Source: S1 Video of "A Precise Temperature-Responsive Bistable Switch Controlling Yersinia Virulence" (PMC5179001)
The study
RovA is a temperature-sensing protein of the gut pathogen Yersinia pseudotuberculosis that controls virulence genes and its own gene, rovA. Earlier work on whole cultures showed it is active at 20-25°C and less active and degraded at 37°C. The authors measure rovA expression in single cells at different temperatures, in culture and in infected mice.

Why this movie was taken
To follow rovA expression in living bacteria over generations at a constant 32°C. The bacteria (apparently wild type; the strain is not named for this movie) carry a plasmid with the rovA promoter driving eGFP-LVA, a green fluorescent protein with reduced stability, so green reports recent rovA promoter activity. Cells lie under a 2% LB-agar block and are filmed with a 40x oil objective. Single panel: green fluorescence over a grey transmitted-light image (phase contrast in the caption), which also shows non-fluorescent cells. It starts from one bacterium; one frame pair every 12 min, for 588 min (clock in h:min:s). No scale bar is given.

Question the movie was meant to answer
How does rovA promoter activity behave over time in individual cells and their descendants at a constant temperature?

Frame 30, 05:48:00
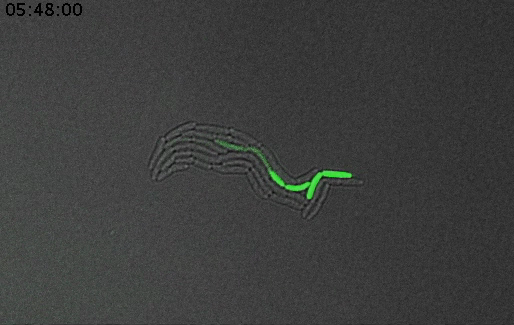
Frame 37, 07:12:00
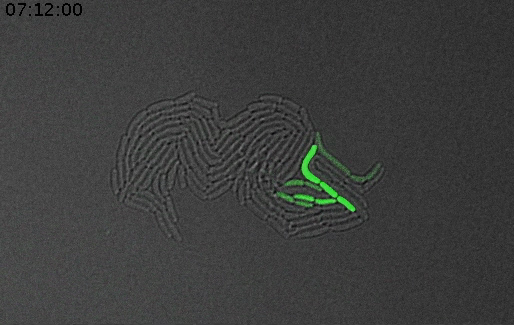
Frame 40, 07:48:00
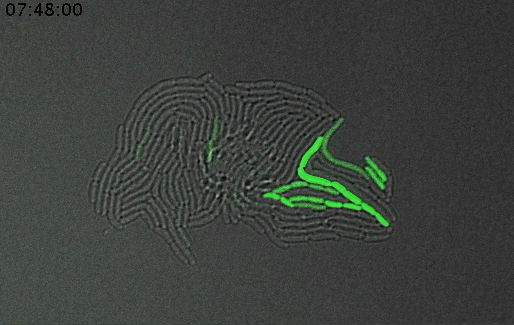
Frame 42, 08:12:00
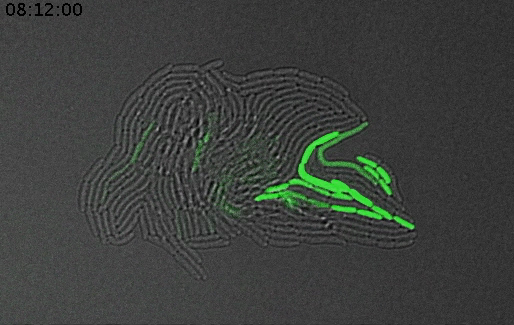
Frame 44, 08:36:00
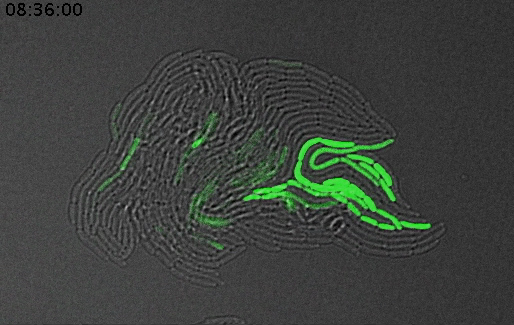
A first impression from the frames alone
Separate branches reach a shared minimum near 07:00-07:12 and then rise together. Frames: flank cells that dimmed by 06:24 and most of the touching intermediate cluster are at low or intermediate levels around 07:00-07:12, then brighten by 07:48 while growing. Dark files begin to show signal at 07:24. Earlier losses were staggered by lineage, so the shared turn is different. Established: RovA is itself a thermosensor, so a small drift in stage or objective temperature could lower and then restore expression across lineages. The notes raise nutrients and crowding but not temperature drift. A focus or exposure change could also contribute, since background haze varies between frames, but two cluster neighbours dim while others rise, which argues against a pure brightness change. Inference: a common input acts on a noisy switch.

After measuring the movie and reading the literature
Shared dip is probably an image brightness artefact
The moment when separate bacterial branches all looked dimmest is mainly one frame in which the whole green image, empty background included, is dimmer; without that frame the branches turn at different times, and several lit and dark groups then brighten one after another.

What cannot be tested comes first: the raw fluorescence frames, the exposure record and the stage temperature are not available, and the other two movies end before 07:12.

Yersinia cells in this movie switch their rovA reporter on and off by lineage. The first reader saw separate branches dim together near 07:00-07:12 and then rise together, as if one input had reached them all.

The common dip is in the pixels. At frame 37, 8 of 8 unsaturated branches fall; at frame 38, 5 of 5 that can still be paired rise. One of the eight may have left its measuring path. But the empty lower-left corner does the same: its green haze is 6.5, 0.3 and 7.6 at frames 36, 37 and 38. Short-term changes in total green follow this haze across the movie (Spearman 0.77; 0.69 without frames 36-38; 0.66 in frames 11-30 alone). So a brightness change of the whole green image is the best account of the shared low point. Two results do not help it. A second test on dim pixels alone gave 0.17 over 12 frames and could not decide, and haze beside the cells changes by far less than the cells do. Whether the change is an offset or a gain is also undecided.

Without frame 37 the branches separate. Four are lowest at frame 35, two at frame 38, one only fades, and two are lowest at frames 40-41, where parts of the cluster become diffuse. Trial haze corrections move some of these by 1-3 frames.

A later rise survives. The long flank cell goes from 60 to 85 between frames 38 and 42 while haze falls. Four formerly dark regions cross the same threshold at frames 39, 41, 43 and 45. This is a staggered start, not one turn, and it was counted in one colony.

Temperature drift fits the dip poorly: it lasts one frame and includes background, and in the paper ON cells return only about 3-4 h after a full shift to 25 C (Fig 2A). A small drift around 32 C was not tested. In S2 and S3 no colonies share a trough and recovery, though three S2 colonies dim together just before that movie ends. Growth-phase and medium effects on rovA are known from whole cultures and could favour the later rise; this is untested.

The nearest known work is the source paper itself. It reports spontaneous switching in 2-3 h, and its Fig 1E stops at 420 min, one frame before the dip. What is left beyond it is only the staggered late rise, an ordinary further case of that switching.

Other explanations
1. Temperature drift acting on RovA. For: the ON fraction changes steeply between 30 and 34 C (Fig 1D). Against: empty background dips too; the dip and return take two 12-min steps, whereas after a 37-to-25 C shift ON cells reappear only after about 3-4 h (Fig 2A; Fig 3A); four dark regions start at different frames. A small drift around 32 C was not tested by the paper. About 4% for the dip, 10% for the later rise.

2. Focus change. For: some cells go diffuse from about frame 41. Against: grey sharpness rises smoothly over frames 35-39 (6.9, 7.1, 7.3, 8.1, 9.3); cells stay outlined at 37. A shift in the fluorescence frame alone is not excluded. About 12% for the dip.

3. True common biological pulse. For: 8 of 8 unsaturated branches take part, and the visible haze change is small. Against: turning points separate without frame 37, and background takes part. About 4%.

4. Growth-phase or nutrient effect on the later rise, not the dip. For: rovA depends on growth phase and medium in whole cultures; apparent area doubling lengthens from 58 min (frames 31-36) to 104 min (41-46). Against: a second layer and the field edge confound area; many outer cells stay dark; staggered onset. Untested.

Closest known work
PMC5179001 (source, opened): nearest. Same movie; independent reversible switching at 32 C and slow reactivation. Left as new: only the staggered late rise after 07:24 in one colony, a further case of its reported switching.
PMC2676509 (opened, keyword passages): RovA thermosensing; transcription and stability depend on growth phase in whole cultures. Differs: no single cells, no time-lapse.
PMC5428675, PMC3523269 (search abstracts only, not opened): RovM and Crp/Csr nutrient control. Differ: no microcolony timing.
PMC2796861 (search abstract only, not opened): bistable bexR switch in Pseudomonas. Same kind of switch, no shared dip.

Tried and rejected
- Frame 37 as a biological trough: rejected, background dips and returns with it.
- Offset against gain: undecided; my earlier preference for offset is withdrawn.
- Dim-ridge test: failed as a control, too few usable frames (0.17, n 12).
- S2/S3 background as a brightness control: clipped at zero in most frames, unusable.
- Haze correction with slopes 2-4: sensitivity test only, haze is clipped; fitted slope 4.5, r 0.51, without frames 36-38.
- Median change against haze change: Pearson 0.71 (p 0.03) but Spearman 0.48 (p 0.19), 9 steps.
- Colony segmentation failed before frame 14, those values discarded.
- First S3 box for the top colony caught a bright edge; remeasured.

